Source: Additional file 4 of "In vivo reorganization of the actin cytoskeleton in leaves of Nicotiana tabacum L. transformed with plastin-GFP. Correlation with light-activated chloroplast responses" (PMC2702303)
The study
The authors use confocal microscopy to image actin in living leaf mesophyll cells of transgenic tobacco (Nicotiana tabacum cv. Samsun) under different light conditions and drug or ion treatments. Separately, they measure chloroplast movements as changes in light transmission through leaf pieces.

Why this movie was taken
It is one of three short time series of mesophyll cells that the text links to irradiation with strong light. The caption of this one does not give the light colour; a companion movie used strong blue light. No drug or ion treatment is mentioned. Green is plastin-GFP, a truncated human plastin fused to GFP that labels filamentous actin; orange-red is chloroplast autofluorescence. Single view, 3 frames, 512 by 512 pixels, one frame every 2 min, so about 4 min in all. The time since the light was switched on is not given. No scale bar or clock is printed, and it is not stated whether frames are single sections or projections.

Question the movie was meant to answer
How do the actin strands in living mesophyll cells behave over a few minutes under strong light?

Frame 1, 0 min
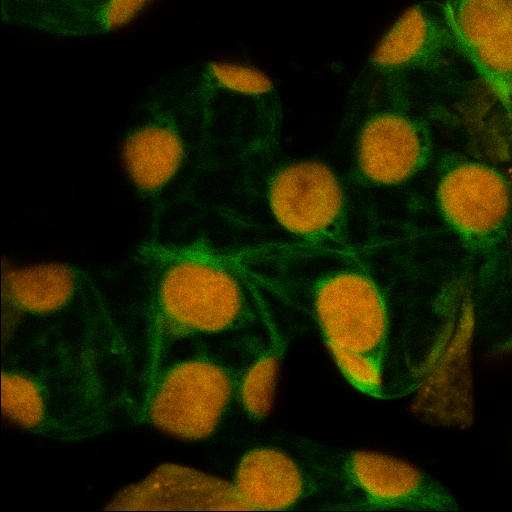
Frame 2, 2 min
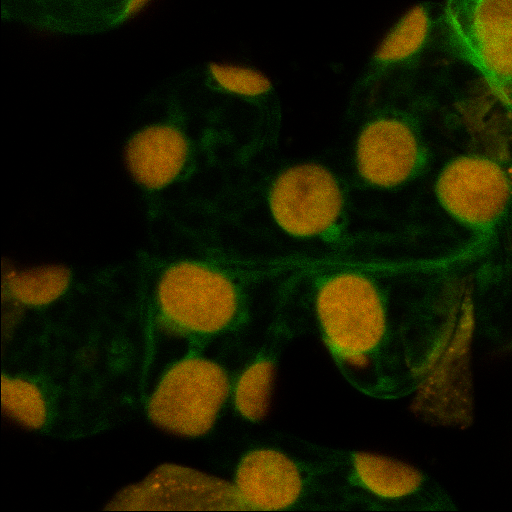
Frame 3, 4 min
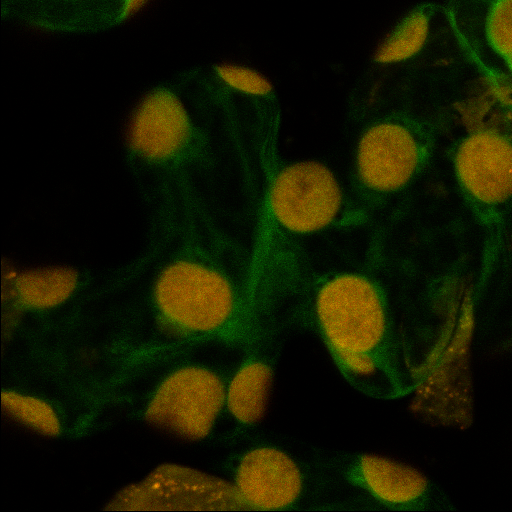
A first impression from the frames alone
Chloroplasts that move carry actin label mainly on their trailing side. Seen: the far-right chloroplast shifts up and outward while its strongest label stays on its lower side and trails down the cell. The upper-left chloroplast moves toward the lobe tip and, at 4 min, has label and strands on the side it left. The right-hand chloroplast of the lower cell shifts slightly away from the patch on its left. Known: in Arabidopsis, short chloroplast-associated actin filaments accumulate at the leading side during light-directed movement. Inference: these shifts may be pushed, tethered from behind or carried by streaming instead of being driven by leading-edge filaments. Alternatively, the rear label is displaced cytoplasm holding unbound probe, and plastin-GFP may not resolve the short filaments.

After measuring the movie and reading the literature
Trailing actin label is mostly cell shape
Two of the six chloroplasts that moved most in this tobacco leaf movie have more green actin label behind them than in front, but in 11 of 13 chloroplasts, moving or still, the brighter side simply faces the inside of the cell, so the movie does not show that chloroplasts are pushed or held from behind.

Two tests the claim needs cannot be run on this movie: a free fluorescent protein control, and imaging fast enough to see whether label comes before or after movement. The test that can be run, label side against direction, did not support the claim, but it has little power: with six movers a true rear bias of 0.3 would be detected 34% of the time.

In Arabidopsis, actin and its partner THRUMIN1 gather at the front of moving chloroplasts. The first reader saw label at the back of three tobacco chloroplasts. After removing chlorophyll bleed-through, two of the three hold. The upper-left one moves 29 px and turns from balanced (-0.05) to rear-heavy (+0.44). The far-right one moves 9 and 26 px and is rear-heavy throughout (+0.31 to +0.42), in every setting tried. The third is +0.13 before and +0.01 after.

Counting every chloroplast that moved over 6 px, 2 of 6 are rear-biased, 2 balanced and 2 front-biased (mean +0.08, p = 0.37). Some measurements lean the other way: a second segmentation gives a weak rear trend after movement here (p = 0.054, 5 of 6 largest steps) and in S3 (p = 0.035), from non-independent steps. S5 shows 11 of 21, chance. There, one 40 px mover is rear-biased in 13 of 15 frames, while four tracks of 21-27 px are balanced or front-biased.

Cell shape explains more. In 11 of 13 chloroplasts the bright side faces the cell interior, and movers are no more asymmetric than still ones. The upper-left chloroplast follows this in all frames: as it moved up the lobe, the interior came to lie behind it. The far-right one does not follow it. Its rear label was present before it moved, joins a strand, and weakened as it moved; its leading side is cut by the image edge. Attachment to a strand is plausible there but untested.

Whether the label is filaments or loose probe is also untested; a bright nucleus in S5 suggests some probe is not on filaments.

The source describes chloroplasts attached to wide strands under strong light and shows thicker bundles, but neither the passages read nor the figures opened relate label to direction. The nearest paper opened is PMC8566215, which reports leading-edge label. What remains as new is two examples here and one in S5, with no demonstrated link to motion. The movie does not contradict the leading-edge mechanism.

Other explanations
1. Displaced cytoplasm holding unbound probe gathers behind (about 40% as a contributor; overlaps with the main account). For: diffuse wedge behind the S5 mover; S5 nucleus reads 95 against 23 over the large pale region of a neighbouring cell and 1 outside cells, so some probe seems to be nuclear or soluble. Against: no free-GFP control, cannot be run.
2. A reorganising strand or streaming carries or holds the chloroplast (about 30% for the far-right one). For: strand attached below it; strands are rebuilt between frames. Against: 2 min intervals do not show order of events.
3. Rear actin pushes or tethers as a general mechanism (about 5%). For: 2 of 6 movers here and 1 long track in S5; weak positive trends after movement in a check. Against: 4 of 6 movers balanced or front-biased, four S5 tracks front-biased or near balanced, cell-shape result.
4. Leading-edge filaments present but unresolved: not testable; nothing here contradicts it.
5. Drift or bleed-through: excluded for the two clear cases. Depth change of the upper-left chloroplast, whose outline changes, is not excluded.

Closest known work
Nearest opened: PMC8566215 (passages): in Arabidopsis, THRUMIN1-YFP gathers at the leading edge in blue light, leading versus lagging P = 0.0291. Same front-rear question, opposite side, directed microbeam. It also summarises Kadota 2009 GFP-mTalin at the leading edge.
PMC4911103 (passages): front-biased chloroplast actin called essential for directed movement. 
PMC9237684 (passages): KAC1 and THRUMIN1 at the leading edge, front push model. 
PMC4853393 (passages): cites leading-edge filaments in Mougeotia. 
PMC13680970 (passages): indirect organelle movement in N. benthamiana epidermis; no chloroplast rear label seen in those passages. 
PMC2722281 (Kadota 2009): not open.
Left as new: only two rear-heavy movers here and one in S5, without a demonstrated link to motion. Searches showed no report of rear actin on moving chloroplasts in the titles and openings returned.

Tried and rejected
Drift and bleed-through as sole cause. Empty pixels outside the cell as sole cause (masking changes little). Speed correlation: null in a check, weak positive after movement in a check for this movie and S3, null in S5. My earlier seven-step test (p 0.28) counted the far-right chloroplast twice; one value per chloroplast gives p 0.37. The 8 px first step at (351,320) was set aside: its area falls 5202 to 4407 px as a merged body changes. S5 net-displacement tracks used to suppress jitter.

